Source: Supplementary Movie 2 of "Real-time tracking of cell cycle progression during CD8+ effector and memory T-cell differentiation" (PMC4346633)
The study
The authors use T cells from mice carrying the Fucci cell cycle reporters to follow the division of single CD8+ T cells after activation, and relate it to cell state.

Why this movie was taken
It compares cells of different size within one culture. Mouse Fucci CD8+ T cells were stimulated with anti-CD3ε and anti-CD28, sorted at the 8th division generation (by dye dilution) and placed in microgrid wells with IL-2. Two square wells are shown over bright field: larger cells left, smaller cells right, imaged at the same time under the same conditions. Green is mAG-hGeminin (S/G2/M); red is taken to be mKO2-hCdt1 (G0/G1). Cells can also lack both signals, for example in early G1. Confocal, 20x objective, 6-8 z-planes 0.8-1.2 µm apart, from the 3rd imaging day. The printed clock runs from 0 to about 3 h 39 min over 45 frames, about 5 min per frame (the caption says every 3-4 min). No scale bar in the frames.

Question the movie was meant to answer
How do reporter signal, size and division behave over time in the larger and the smaller cells?

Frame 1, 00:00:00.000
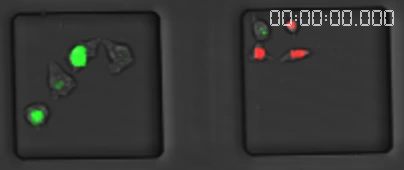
These are CD8+ T cells that have already divided about eight times since anti-CD3ε/anti-CD28 activation and are now kept going by IL-2, which in T cells generally sustains growth and G1-to-S entry. Their Fucci reporters read out two ubiquitin ligases. APC/C-Cdh1 destroys mAG-hGeminin in G1, so the probe builds up only through S/G2/M; SCF-Skp2 destroys mKO2-hCdt1 once S phase begins, so that probe builds up in G1 and in resting G0 cells. Just after mitosis, both can be absent. Because all the cells have the same division history, the experiment asks whether size goes with a different cycling state.

At the start it does. The large cells are spread across the cycle: one has a nucleus full of hGeminin and is probably in late S or G2, a rounded one is also strongly positive, an angular, crawling-shaped one has only a weak nuclear signal, as in early S, and the fourth is nearly negative, consistent with early G1. Three of the four small cells carry strong hCdt1, so they are in G1 or G0; one frame cannot separate a pause from exit. The fourth shows only faint, speckled hGeminin-channel signal, which could be weak reporter or autofluorescence.

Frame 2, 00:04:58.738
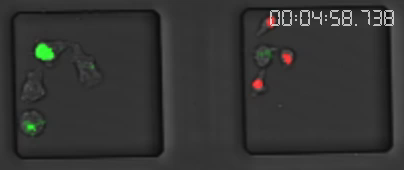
The large cells are migrating while they cycle. The strongly hGeminin-positive one has moved more than a cell width in five minutes, its nucleus leading and its cytoplasm trailing, the usual amoeboid polarity of an activated T cell. Its reporter stays high, so it is still in S/G2 and crawling does not have to wait for G1.

The rounded large cell has not travelled far, and its compact hGeminin signal has shrunk to a small bright patch with fainter, ragged signal around it. Rounding plus dispersal and loss of the probe could mean mitosis, with nuclear envelope breakdown and then APC/C destroying hGeminin, but I see no furrow; a focus shift or a dying cell would also fit.

The angular cell's weak signal is gone, so my early-S reading is unsafe: it may have been focus-dependent or background.

The three small hCdt1-positive cells also move and change shape yet keep their signal, so G1/G0 cells here are motile too.

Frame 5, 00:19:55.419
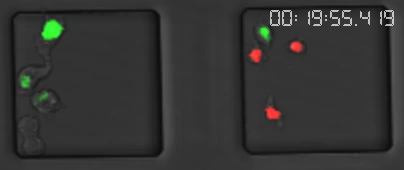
The rounded large cell is dividing, which settles the earlier doubt in favour of mitosis. It stayed spherical with hGeminin scattered through the cell, as expected once the nuclear envelope has broken down. Within the last five minutes it pinched into two similar, still apposed lobes, and hGeminin fell below detection. That timing fits APC/C switching on at anaphase and destroying the probe as the furrow ingresses. Neither lobe shows hCdt1, matching the double-negative window of early G1.

The strongly positive large cell keeps crawling in S/G2. The other two also show nuclear hGeminin, so my early-G1 reading of the fourth was probably wrong; their signal waxes and wanes too quickly to follow synthesis, and focus probably contributes.

The faint small cell now has a compact hGeminin-positive nucleus. Five minutes is short for new accumulation, so it was probably already in S/G2 and partly out of focus. The three hCdt1-positive small cells keep moving, still in G1/G0.

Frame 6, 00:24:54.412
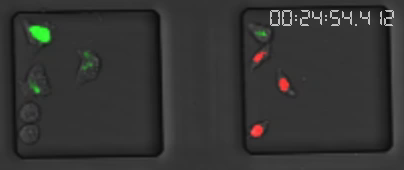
The large cell has completed furrowing: its two lobes are now separate, equal-sized round daughters lying side by side. A thin midbody bridge could still join them, since abscission cannot be resolved here. Both daughters lack hGeminin and hCdt1, so they are newly in G1, with APC/C-Cdh1 probably keeping hGeminin low and too little time passed for hCdt1 to build up and its fluorophore to mature. They stay spherical while their neighbours crawl, probably because they have not yet relaxed the stiff mitotic cortex and repolarised.

The strongly hGeminin-positive large cell remains in S/G2. The two weaker ones have polarised, one having crawled well into the open well, but their signal is now patchy and off-centre, so I would not call these filled nuclei or stage them finely.

The small hGeminin-positive cell has dimmed and become ragged without rounding up, which suggests focus more than mitosis. The three hCdt1-positive small cells elongate and migrate, one by several nuclear widths, still in G1/G0.

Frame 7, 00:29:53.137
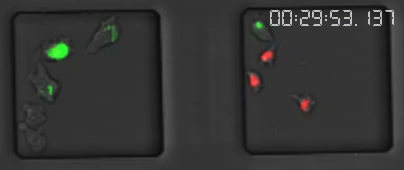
The newborn daughters are leaving their mitotic shape and entering early G1 as spreading cells. Within five minutes of being smooth spheres, both have become irregular and lobed, still side by side. This probably reflects relaxation of the stiff mitotic cortex and renewed actin protrusion, but they have not yet clearly polarised or moved off. Both still lack hGeminin and hCdt1, so shape recovers before the G1 probe becomes detectable.

The strongly hGeminin-positive large cell has crawled about a nuclear width while staying in S/G2. The two weaker large cells are elongated with tapering tails, and their signal is again only small patches that change position. In the small dim cell it is now a spot much smaller than a nucleus, so my earlier S/G2 call there was too firm; vesicular autofluorescence or weak reporter would fit.

The three hCdt1-positive small cells remain in G1/G0. At least one has travelled about two cell lengths, too far to match the lower two individually with certainty.

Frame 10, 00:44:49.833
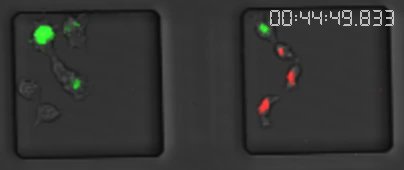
The two newborn daughters have regained motility in early G1 but probably remain tethered. They have moved up the well and drawn apart, and one now has a pointed tail, yet a thin process joins them early in the interval and a faint line still crosses the gap at its end. A midbody bridge about 25 minutes after furrowing would explain this, though a membrane tether between touching cells could look the same. Both still lack hGeminin and hCdt1, so APC/C-Cdh1 is probably still clearing hGeminin while hCdt1 has yet to reach detectable levels.

The strongly hGeminin-positive cell wanders back and forth, its nucleus deforming and rounding again above a trailing cytoplasm. It remains in S/G2, with no mitotic rounding of the whole cell.

In the weaker large cells and the small dim cell, hGeminin-channel signal vanishes and returns within minutes, too fast for destruction and resynthesis. All three small hCdt1-positive cells dim at the same moment and recover by the end. Loss shared by cells in different phases, and by two probes with different ligases, points to shifting focus, so the weak cells' phase stays open. The three show no lasting hCdt1 loss of the kind expected on S-phase entry; they remain motile in G1/G0.

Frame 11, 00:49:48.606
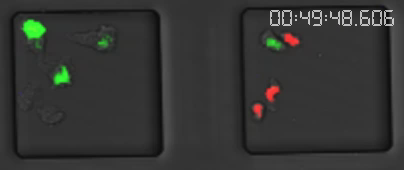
The middle large cell is now probably best read as in S/G2: hGeminin fills a broad, notched, nucleus-sized area where there was only a small patch five minutes ago. That is too fast for new synthesis to explain easily. The cell has also shortened from a long crawling shape to a compact one, so its nucleus probably moved into the imaged planes, and the notch may be a nucleus bent by the cortex. The upper large cell has polarised, with a long tapering tail behind its patchy signal, and its phase stays open. The brightest cell has crawled into the well corner, still in S/G2.

Both daughters remain double-negative about 30 minutes after furrowing, consistent with early G1.

The small hGeminin-positive cell keeps a compact patch about the size of its neighbours' hCdt1 signals, which shifts my reading back toward S/G2. An hCdt1-positive cell now lies against it, yet each keeps its own reporter, so neighbours in this well are probably in different phases. All three hCdt1-positive cells remain motile in G1/G0.

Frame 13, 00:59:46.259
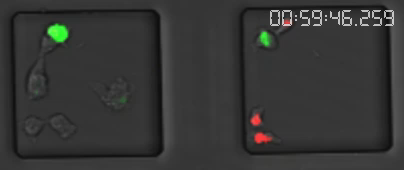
The two daughters still look joined: the thin strand between them is clearer now, crossing the gap throughout this interval while both crawl down the well, one staying rounded and the other drawing out into a tapered, then blocky shape. It could be a midbody bridge about 40 minutes after furrowing, or just a membrane tether between touching cells. Both remain double-negative, as in early G1.

The middle large cell weakens my S/G2 call. Its broad hGeminin signal vanished within five minutes as it elongated, leaving only a speck, with no rounding or furrow to suggest APC/C-driven destruction at mitosis. A nucleus slipping out of the imaged planes remains likelier, but its phase is open. Its long tail now reaches the brightest cell, which has turned back out of the corner, still in S/G2.

The small hGeminin-positive cell dims and recovers without dividing, again suggesting focus. The hCdt1-positive cell beside it has crawled away, trailing a thin process and partly hidden by the clock; the other two have moved down the well, still in G1/G0.

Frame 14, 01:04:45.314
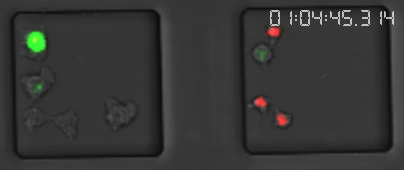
The two daughters now look more likely to be still joined: the thin strand between them persists about 45 minutes after furrowing, although both have spread into angular shapes. A midbody bridge being pulled by two crawling cells would fit, but a membrane tether is not excluded. Neither shows hCdt1 yet, so early G1 remains the best reading.

The middle large cell has withdrawn its long tail and put out a broad lobe, as crawling T cells do when they repolarise. Its small hGeminin-channel patch has returned while the right-hand large cell's has vanished, so neither can be staged. The brightest cell has moved to the side wall with a rounder nucleus. Its signal is still confined there, arguing for S/G2 rather than mitosis.

The small hGeminin-positive cell has become smoothly round, with a dimmer, ragged signal. This could be mitotic rounding, but it has dimmed and recovered before and shows no furrow. The three hCdt1-positive cells keep crawling in G1/G0.

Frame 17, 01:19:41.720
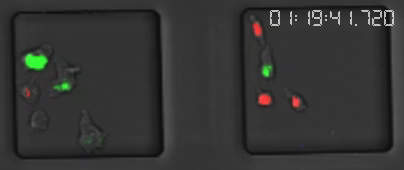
One newborn daughter has probably started building up hCdt1, the first sign of progress through G1 about an hour after furrowing. A narrow streak appears inside one of the pair while its sister stays double-negative. APC/C-Cdh1 would still be active and SCF-Skp2 low, letting the probe gather and its fluorophore mature. One frame cannot show whether the sisters truly differ or one nucleus is simply out of focus. They stayed close, but the strand is gone and a gap separates them, so any bridge has probably broken.

The brightest large cell crawls down the wall with a squeezed, kidney-shaped nucleus, still in S/G2. The middle cell's hGeminin patch is brighter but small, so its phase remains open.

The small hGeminin-positive cell elongated and kept its signal without dividing, so its rounding was not mitosis; S/G2 is now likelier. All three small hCdt1-positive cells dimmed as they stretched, then recovered, which fits nuclei moving through focus rather than SCF-Skp2 destruction at S-phase entry.

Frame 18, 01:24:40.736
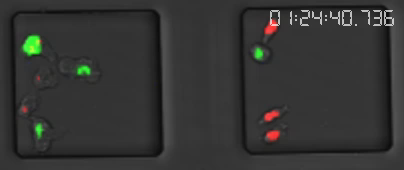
Both newborn daughters now probably carry hCdt1, so the apparent difference between the sisters last time was more likely focus or detection than a real divergence. About 65 minutes after furrowing, each has a small spot of the G1 probe, as expected if SCF-Skp2 activity is still low and hCdt1 is just reaching detectability. The spots are much smaller than a nucleus, so autofluorescent granules are not excluded.

The brightest large cell has crawled back up the wall trailing a long process, its nucleus still full of hGeminin. Specks of hCdt1-channel signal lie over it, too patchy to call a true double-positive, early-S state, so I keep it in S/G2. The middle cell's hGeminin is now a bright arch, probably a bent nucleus, favouring S/G2. The lowest cell appears to have crossed to the daughters and regained a compact patch, probably through focus.

The small hGeminin-positive cell has rounded up again, but with compact signal and no furrow. The three hCdt1-positive cells keep crawling in G1/G0.

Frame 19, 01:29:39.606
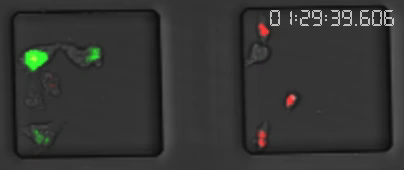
The newborn daughters have not clearly established their G1 signal: about 70 minutes after furrowing, one shows only faint, split hCdt1-channel streaks and the other none. I was too ready to read last frame's spots as hCdt1 build-up; weak signal moving through focus, or autofluorescent granules, fits as well. Early G1 still follows from their recent division.

The brightest large cell has moved back down the wall, its nucleus still full of hGeminin, so it remains in S/G2. Its long process meets the tapering end of the middle cell, whose hGeminin lies at the far end, as if the two are crawling apart while touching or tethered. The lowest cell has spread, its hGeminin broken into patches that do not stage it.

The small hGeminin-positive cell has lost its signal and changed from round to tailed without dividing, so focus is again likelier than mitotic destruction. Among the hCdt1-positive cells, one has crawled to mid-well and another has a two-lobed signal, probably a nucleus squeezed during migration; all stay in G1/G0.

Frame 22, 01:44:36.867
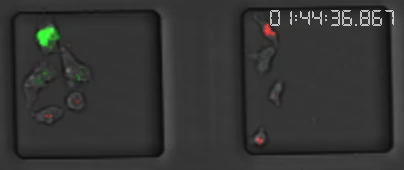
The newborn daughters are probably beginning to build up hCdt1 after all, about 85 minutes after furrowing. Both show signal at the start and end of this interval's later part, and one flares more strongly between, so repeated detection partly offsets my last doubt. The signal is still a speck or two that flickers, not a filled nucleus, so granules remain possible. They crawled away from the side wall as the formerly lowest large cell moved up past them; one daughter has since rounded, which so early in G1 suggests a pause in crawling rather than mitosis.

The brightest large cell has climbed toward the top of the well, its hGeminin going from round to notched, probably a nucleus folding during migration; S/G2 still fits.

In the small-cell well, the mid-well cell held strong hCdt1 until it vanished in the last five minutes. SCF-Skp2 destruction at S-phase entry could do this, but so abrupt a loss may be focus; whether it recovers will decide. The bottom cell has also dimmed but remains positive.

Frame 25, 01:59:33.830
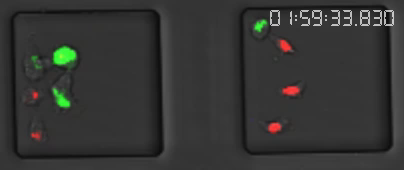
The two newborn daughters are now more convincingly accumulating hCdt1, about 100 minutes after furrowing. Both keep detectable signal throughout this interval, and in one it has grown from specks to a compact patch. Low SCF-Skp2 activity and a maturing fluorophore would produce this slow, uneven rise, so early to mid-G1 fits. The signal is still smaller than a nucleus, and the rise is not steady.

The small cell that had lost hCdt1 regained it within five minutes and is now strongly positive. That rules against S-phase entry and favours focus. All three small hCdt1-positive cells remain motile in G1/G0, while the fourth, now rounded in the corner, has recovered compact hGeminin, again supporting S/G2.

Among the large cells, the brightest has become compact and round, with hGeminin filling most of it. It could be nearing mitosis, but the signal remains confined, so late S/G2 is safer. One weaker cell shows a nucleus-sized hGeminin signal, then a bright elongated one, probably a nucleus squeezed during crawling; S/G2 is now likely. The other flickers from bright to absent to patchy and stays unstaged.

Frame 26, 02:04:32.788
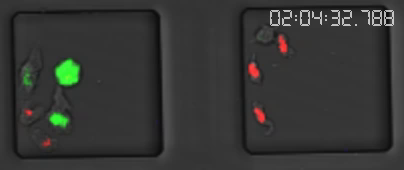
The brightest large cell is probably preparing for mitosis. It has lost its trailing cytoplasm and become compact, and hGeminin now reaches almost to the cell edge, where last time a rim of cytoplasm lay outside it. Nuclear envelope breakdown in a rounding cell could spread the probe this way, but so could a large G2 nucleus in a contracted cell. The persistently high signal indicates that APC/C has not yet destroyed it, and there is no furrow.

The middle large cell has crawled down the well with hGeminin in a compact patch and a tapering tail behind, supporting S/G2. The upper one has elongated along the wall, its weak signal still patchy.

Both newborn daughters keep small hCdt1 spots, without a further rise, so early to mid-G1 still fits.

The small hGeminin-positive cell has dropped to a faint trace without dividing, probably focus again. Its three hCdt1-positive neighbours remain bright, with elongated nuclei; one has apparently crossed to the side wall, so G1/G0 does not limit their speed.

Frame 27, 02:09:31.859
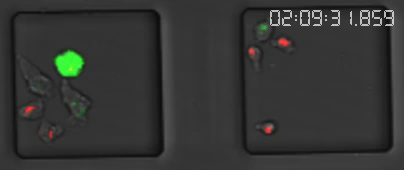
The brightest large cell has probably entered mitosis. It has become rounder, and hGeminin now covers a wider area that reaches the cell edge almost all round, as expected if the nuclear envelope has broken down and let the nuclear probe spread through a rounded, stiffened cell. Saturated signal could hide a nuclear boundary, so late G2 is not excluded. With hGeminin still high and no furrow, APC/C has probably not yet begun destroying it, which would place the cell before anaphase.

The middle large cell's compact hGeminin has collapsed to faint patches while the cell stretched out and kept crawling. Without rounding or division, this is again more likely focus than destruction; the upper cell has dimmed similarly.

One newborn daughter's hCdt1 patch has enlarged while its sister keeps only a streak, supporting uneven build-up through G1.

The small hGeminin-positive cell has regained a spot. Its three hCdt1-positive neighbours show smaller signals as they turn and shorten, but remain in G1/G0.

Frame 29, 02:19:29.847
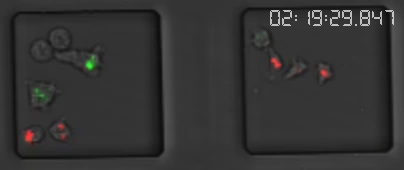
The brightest large cell has divided, confirming that it had entered mitosis. Midway through the interval it was still one smooth sphere, but its hGeminin had already fallen from a filled cell to ragged patches around a dark gap, which could be where the condensed chromosomes lie. Five minutes later two equal, round daughters sit side by side with no detectable hGeminin or hCdt1. APC/C therefore probably began destroying the probe before a furrow was visible, around anaphase onset, and finished within about ten minutes. The daughters are in early G1 and still have their mitotic roundness.

This is the second division among the large cells; no small cell has divided yet.

Two hours after their own furrowing, the older daughters dimmed, then showed brighter hCdt1, one as a substantial patch, supporting G1 build-up. The middle large cell regained compact hGeminin, again favouring S/G2 and focus.

Among the crawling small cells, one has dropped to trace hCdt1; S-phase entry is possible, but earlier losses recovered. The rounded hGeminin-positive one lost and faintly regained signal without dividing.

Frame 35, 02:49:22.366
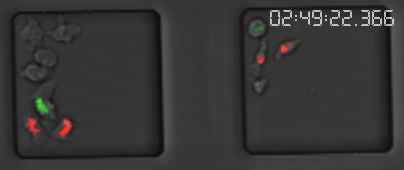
A third large cell has divided: the weakly hGeminin-positive one beside the wall, which I had left unstaged, was evidently near the end of G2. It withdrew its protrusions and rounded up within about ten minutes, hGeminin spread through the sphere and then lay around a dark centre, probably the condensed chromosomes. The probe was nearly gone five minutes before two double-negative daughters appeared at about 2:44, again placing APC/C-driven destruction ahead of visible furrowing. They are already losing their roundness.

The second pair respread within five minutes of being seen as separate spheres and crawled apart, still double-negative after 30 minutes. The oldest daughters, about 150 minutes after furrowing, have both carried strong hCdt1 in larger patches since about 2:34, so G1 build-up is convincing. One showed a point of hGeminin inside its hCdt1 at 2:34, gone five minutes later: too brief to call S-phase entry. The remaining original large cell crawled down past the younger daughters to the oldest pair with a bright, nucleus-sized hGeminin signal, supporting S/G2.

No small cell has divided. The one with trace hCdt1 probably regained it, as all three were positive midway, arguing against S-phase entry; one is faint again now. The hGeminin-positive one has become a smooth sphere since about 2:34, its flickering signal spread in separate patches, which may be mitotic entry.

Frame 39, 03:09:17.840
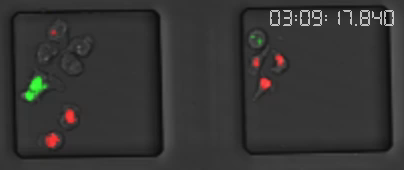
The oldest daughters are now unmistakably in G1, about 170 minutes after furrowing: their hCdt1 has gone from ragged strips to bright, compact, nucleus-like signals held over the last ten minutes. SCF-Skp2 activity is probably still low enough for the probe to keep accumulating. One showed a point of hGeminin within its hCdt1 five minutes ago, now gone again; weak hGeminin near the G1/S boundary would fit, but so would a passing speck.

The four younger daughters crawl and cluster with no hGeminin, as expected in early G1. One shows an hCdt1 speck, probably from the second pair at about 50 minutes; the oldest pair's first specks came at a similar age, but they also flickered.

The remaining original large cell dimmed, then regained strong hGeminin in a large, two-lobed signal as it reversed direction, probably a nucleus squeezed during turning. It remains in S/G2 without rounding.

All three small hCdt1-positive cells are bright again, so the trace signal was not S-phase entry. The fourth has been a smooth sphere for about 35 minutes, longer than the large cells' mitoses. Its hGeminin vanished and returned as scattered spots, and such scatter in a sphere is how the large cells looked before they divided. A slow or delayed mitosis is therefore likely, though a stressed cell with speckled autofluorescence would also fit.

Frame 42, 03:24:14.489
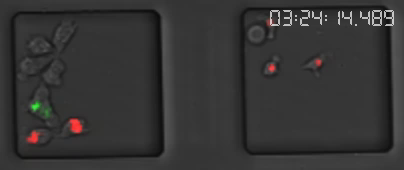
The younger daughters crawl in early G1 while staying tethered to one another. The four have repolarised into elongated cells whose narrow ends meet at a common point, like petals, and they hold this as they move down the wall. Activated CD8+ T cells elsewhere aggregate through LFA-1 and ICAM-1 (PMC6143661), so adhesion at their tails is likely; since the cluster includes two sister pairs, midbody bridges alone cannot explain it. All four are now double-negative, so the hCdt1 speck I noted earlier was not sustained build-up.

The oldest daughters, about 185 minutes after furrowing, also stretch apart with their tails meeting, and both keep strong hCdt1, well into G1. The remaining original large cell swings its tail around while hGeminin alternates between a filled mass and separate patches; without rounding, S/G2 and a deforming nucleus still fit.

The three small hCdt1-positive cells dimmed together, then partly recovered, favouring focus over S-phase entry. The persistently round small cell has lost its hGeminin spots over the last ten minutes and is now a smooth, signal-free sphere. In the large cells such loss came just before furrowing, so APC/C-driven destruction late in mitosis would fit. The shared dimming means focus could contribute, and there is no furrow yet.

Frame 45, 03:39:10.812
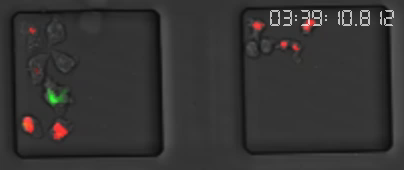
A small cell has divided at last: the persistently round one became oval, then by 3:34 had been replaced by two equal, round daughters, both double-negative as in early G1. This confirms that its hGeminin was real, and its loss at least ten minutes before furrowing fits APC/C-driven destruction. It had been a smooth sphere for about 50 minutes, against 10-20 for the large cells, so mitosis may have been delayed, though rounding alone does not date mitotic entry. Its footprint was about a third larger than its hCdt1-positive neighbours', but only about two-thirds that of a mitotic large cell. Division therefore does not need the large cells' size, although three of the four original large cells divided here.

The three small hCdt1-positive cells remain in G1/G0; the paired spots probably belong to one stretched nucleus.

About 200 minutes after furrowing, one of the oldest daughters shows hGeminin across about a third of its strong hCdt1 signal. Smaller overlaps appeared in this pair at 2:34 and 3:04 and vanished within five minutes; this one is broader, so the G1/S transition is probable but not yet shown to last. The younger daughters show only flickering hCdt1 specks, and the remaining large cell keeps crawling in S/G2 with a deformed nucleus.

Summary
These activated CD8+ T cells cycle under opposing ubiquitin ligases. APC/C clears hGeminin from anaphase through G1, and SCF-Skp2 clears hCdt1 once S phase begins. Cells crawl in every interphase state and stop to round up for mitosis.

Three of four large cells divided: one at about 0:20, the brightest by 2:19 and a third by 2:44. hGeminin fell below detection around furrowing, and the daughters began double-negative. They respread within about ten minutes and resumed crawling. The oldest pair stayed joined by a thin strand until about 1:05, showed flickering hCdt1 from about 1:20 and strong signal from about 2:34. The fourth large cell probably stayed in S/G2.

Three small cells kept hCdt1 apart from brief, reversible dimming, so they remained motile in G1/G0. The fourth, with weaker, flickering hGeminin, divided by 3:34. Much of the rapid flicker is probably focus rather than protein turnover: the two probes, and the two wells, tend to dim and brighten in the same frames.

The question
Partly answered. Larger cells were mostly in S/G2/M and divided more: four became seven, against four becoming five among the smaller cells. Frames at 0:00, 2:09 and 3:39 show the contrast. Three small cells stayed hCdt1-positive for over 3.5 hours without detected S-phase entry, while large-cell daughters passed from double-negative to hCdt1-positive. Size is not absolute, since one small cell divided. Rounded, it had about two-thirds of a mitotic large cell's footprint, yet a third more than its hCdt1-positive neighbours, so even within that well the cycling cell was the bigger one.

The movie cannot show that size causes cycling: S/G2 cells are expected to be larger anyway. Nor can it separate long G1 from G0. In Fucci mice G0 lymphocytes carry more hCdt1 than cycling G1 cells (PMC3774768), but here the daughters' hCdt1 displays as brightly as the small cells'. In the companion movie one cell kept hCdt1 alone for about six hours before hGeminin appeared, so 3.5 hours does not prove exit. With four starting cells per well and focus-sensitive signal, this illustrates a difference rather than measuring one.

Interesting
1. One oldest daughter showed hGeminin overlapping hCdt1 at 3:39, about 200 minutes after furrowing, after smaller, momentary overlaps in the pair at 2:34 and 3:04. This could mean a short G1, while the small cells hold theirs or have exited. A sister pair in the companion movie kept a similar timetable: flickering overlap from about three hours after division, then lasting overlap, with hCdt1 lost by about 4.5 hours. Confidence is moderate, as this movie ends too soon. Longer imaging with PCNA foci or an EdU pulse would test S-phase entry; a CDK2 sensor would separate G1 from G0.

2. The dividing small cell stayed smoothly round for about 50 minutes, against 10-20 minutes for large cells. It could reflect delayed mitosis or merely a non-motile G2 cell. Rounding is clear, and scattered hGeminin favours mitosis, but the delay is uncertain. Labelled chromatin would date mitotic entry, and checkpoint inhibition would test a delay.

3. Four younger daughters from two mothers met at their narrow ends (3:14-3:29), probably by uropod adhesion. The contact is moderately certain, its mechanism a guess. LFA-1/ICAM-1 blockade and midbody and uropod labels would test it, and shared IL-2 signalling could be examined with phospho-STAT5.

